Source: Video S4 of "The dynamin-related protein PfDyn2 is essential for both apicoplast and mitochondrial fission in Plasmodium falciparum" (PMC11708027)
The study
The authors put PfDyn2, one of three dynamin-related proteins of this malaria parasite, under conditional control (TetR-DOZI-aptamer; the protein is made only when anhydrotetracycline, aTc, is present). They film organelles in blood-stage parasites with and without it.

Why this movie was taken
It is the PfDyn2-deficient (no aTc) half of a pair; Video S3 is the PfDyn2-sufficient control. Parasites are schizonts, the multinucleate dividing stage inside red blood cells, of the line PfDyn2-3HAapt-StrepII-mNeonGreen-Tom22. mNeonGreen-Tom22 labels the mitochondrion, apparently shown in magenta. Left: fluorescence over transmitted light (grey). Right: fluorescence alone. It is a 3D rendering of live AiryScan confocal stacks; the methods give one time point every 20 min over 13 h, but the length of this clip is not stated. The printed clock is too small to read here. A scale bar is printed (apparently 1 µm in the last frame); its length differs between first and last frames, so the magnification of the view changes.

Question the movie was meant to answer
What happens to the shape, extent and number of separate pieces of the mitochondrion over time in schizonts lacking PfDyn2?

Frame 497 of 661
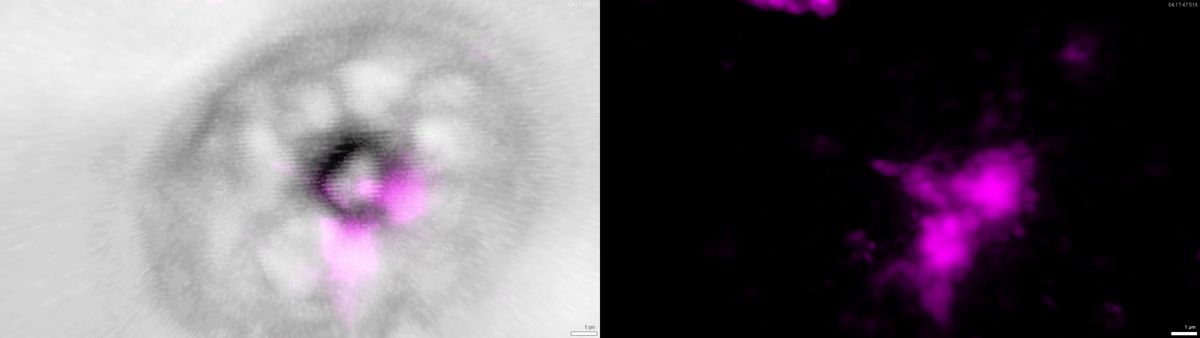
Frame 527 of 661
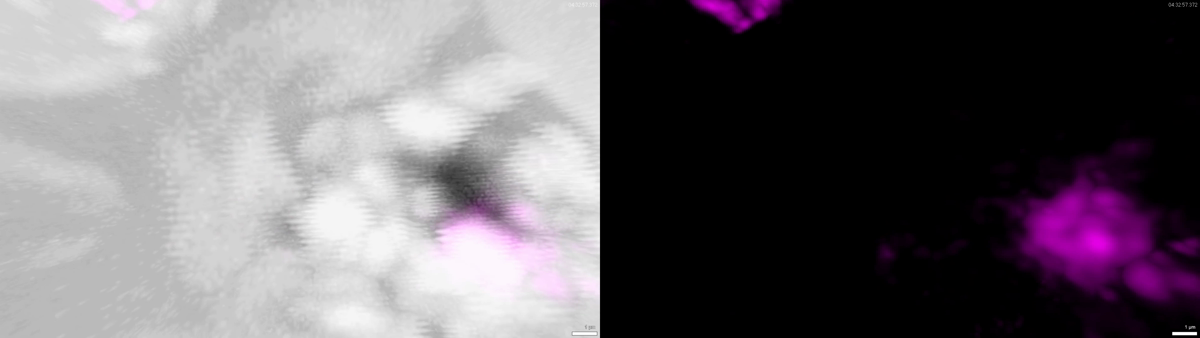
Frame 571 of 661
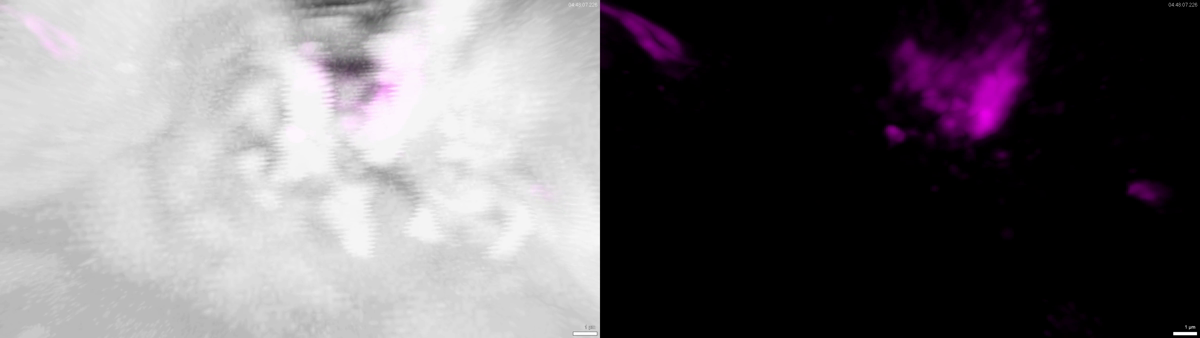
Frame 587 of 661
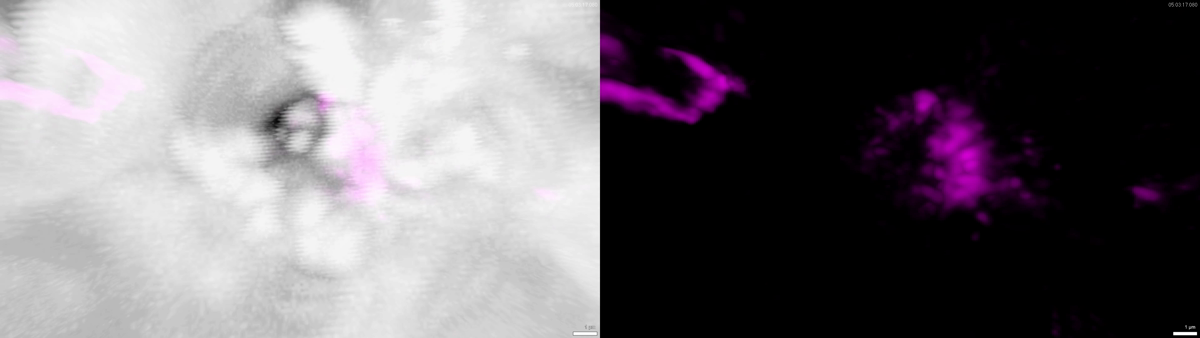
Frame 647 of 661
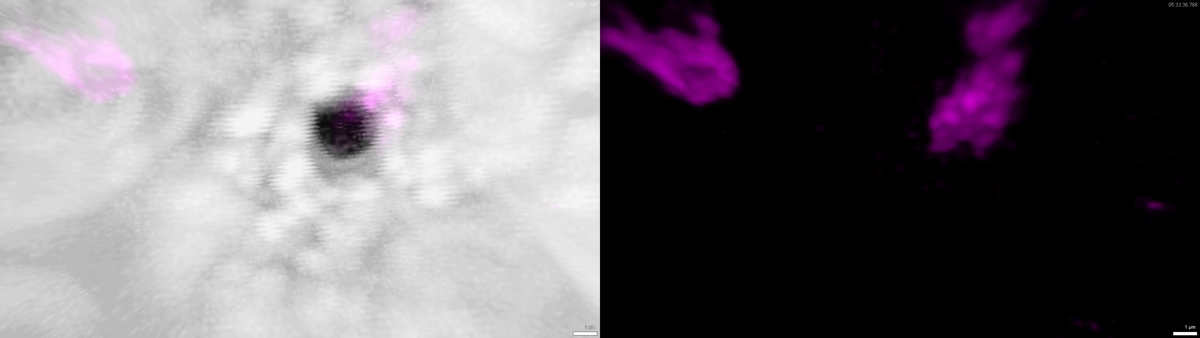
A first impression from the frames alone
Rounded bodies stay gathered around the hemozoin and mitochondrial mass for about an hour after the outline is lost. Seen: the bodies and hemozoin shift together between time points and are still clustered at the end, instead of scattering. Known: normal egress disperses merozoites quickly. Inference: a shared, uncut mitochondrion could physically tether the daughters to one another or to the residual body. Incomplete cytokinesis, an unruptured vacuole membrane or abnormal breakdown would look similar. This is a mechanical consequence of failed organelle division that the question about mitochondrial shape does not cover.

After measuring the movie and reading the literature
Undivided malaria daughter cells stay clumped after egress
In one filmed malaria parasite that could not divide its mitochondrion and plastid, the daughter cells stayed gathered around the leftover pigment for about an hour after the host cell opened; the source paper already reports this for the same cell and explains it as tethering by undivided mitochondria.

After a malaria schizont opens, merozoites normally leave quickly (established knowledge). The first reader noticed that in this PfDyn2-deficient cell they do not.

What is not tested comes first: no movie cuts or shears a strand, or marks the vacuole or plasma membrane, so the link holding the bodies cannot be identified here. The evidence for this movie is one cell.

The observation holds in that cell. The red-cell outline is lost between the stacks stamped 04:17:47 and 04:32:57, and rounded bodies stay packed around the hemozoin in 5 of 5 later stacks, to 05:33:36. The clock gives 61 minutes; the 20-minute spacing in Methods and Fig 3A's labels give 80. The brightest pixels fill 0.43-0.59 of the area 2-5 um from the hemozoin and 0.08-0.12 at 6-10 um, against 0.50 and 0.08 before opening; none of 60 random centres per frame matches it. 'Moving together' is weak evidence: the virtual camera pans within single stacks.

Comparison is qualitative. In sufficient Video S3 the opened sites show no such ring, but with centres placed by eye and no visible hemozoin; one site has some bright material at 1-3 um. Videos S1 and S5 end in one stack of separated organelles, S1 with a small group left at the edge. Deficient Video S2 keeps apicoplast signal around the hemozoin to the end; S6 has one bunched post-egress stack. No control is followed for an hour.

The best account is failed cytokinesis, with uncut organelles keeping basal rings open. In other, mostly fixed, cells the paper shows branches entering merozoites, wide rings, one MSP1 envelope around most nuclei and rings threaded on mitochondria. That mitochondrial strands carry the load in this cell is inferred. Overlap of bodies with Tom22 varies from 0.15 to 0.62 after opening, and many bodies show none, so a strand to each is not shown; shared membrane or the unlabelled apicoplast could do it. Actin-1 and formin-2 knockouts also leave merozoites conjoined around the food vacuole, the former through continuous plasma membrane. An intact vacuole membrane or death is less likely but untested.

None of this is new. The paper says of these very stacks that the 'primary schizont mass' appears 'unchanged for over an hour following egress', and that merozoites are 'forcibly connected by branches of undivided mitochondria'. Only the distance measurement in one cell is added. Low interest.

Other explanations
1. Shared plasma membrane or cytoplasm holds them, organelle being only the cause of failed closure (about 40%; a version of the best explanation, not exclusive). For: MSP1 encloses most nuclei together; actin-1 knockout merozoites remain joined by continuous plasma membrane round the food vacuole. Against: branches do cross necks in U-ExM.
2. Unruptured vacuole membrane (about 10%). For: no marker here. Against: outline lost in one stack, no enclosing rim visible. Not tested.
3. Death or photodamage (about 12%). For: bodies look smaller in the last stack, Tom22 area falls. Against: control cells imaged by the same method disperse. Not tested.
4. Camera or rendering artefact (about 3%). It explains most of the on-screen co-movement, but not the constant distance to hemozoin.

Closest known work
PMC11708027 (opened, source): same cell, same stacks, same claim and tether idea; no spacing measured. Nothing is left as new except the distance measurement in one cell. PMC5557482 (opened): nearest other paper; PfACT1 knockout egresses but merozoites stay conjoined to each other and the food vacuole by continuous plasma membrane (76% of vacuoles, N = 21 for DMSO as quoted); different gene and link. PMC6688858 (opened): PfFRM2 knockout, conjoined merozoites round the food vacuole after egress. Abstract or title only: PMC6522492 (PfCINCH, daughters joined though organelles divide), PMC6448817 (TgDrpC), PMC12083691 (PfAnchor).

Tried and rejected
Radius of bodies capped at 6 um: close to a filled disc, replaced by the random-centre test. Counting bodies: segmentation merges them (3-9 components). On-screen co-movement as evidence of attachment: camera pans. Falling Tom22 overlap as evidence of missing mitochondria: values go up to 0.62 at frame 585, no clean trend. Radius of gyration as a dispersal score in other movies: S1 rises only 2.92 to 3.54 um, S2 has no trend, and S3 left ends at 1.16 um from three leftover specks; so dispersal in S1 and S5 rests on viewing. Control clusters in S3: a few bright bodies for one or two stacks, no hemozoin-centred ring.

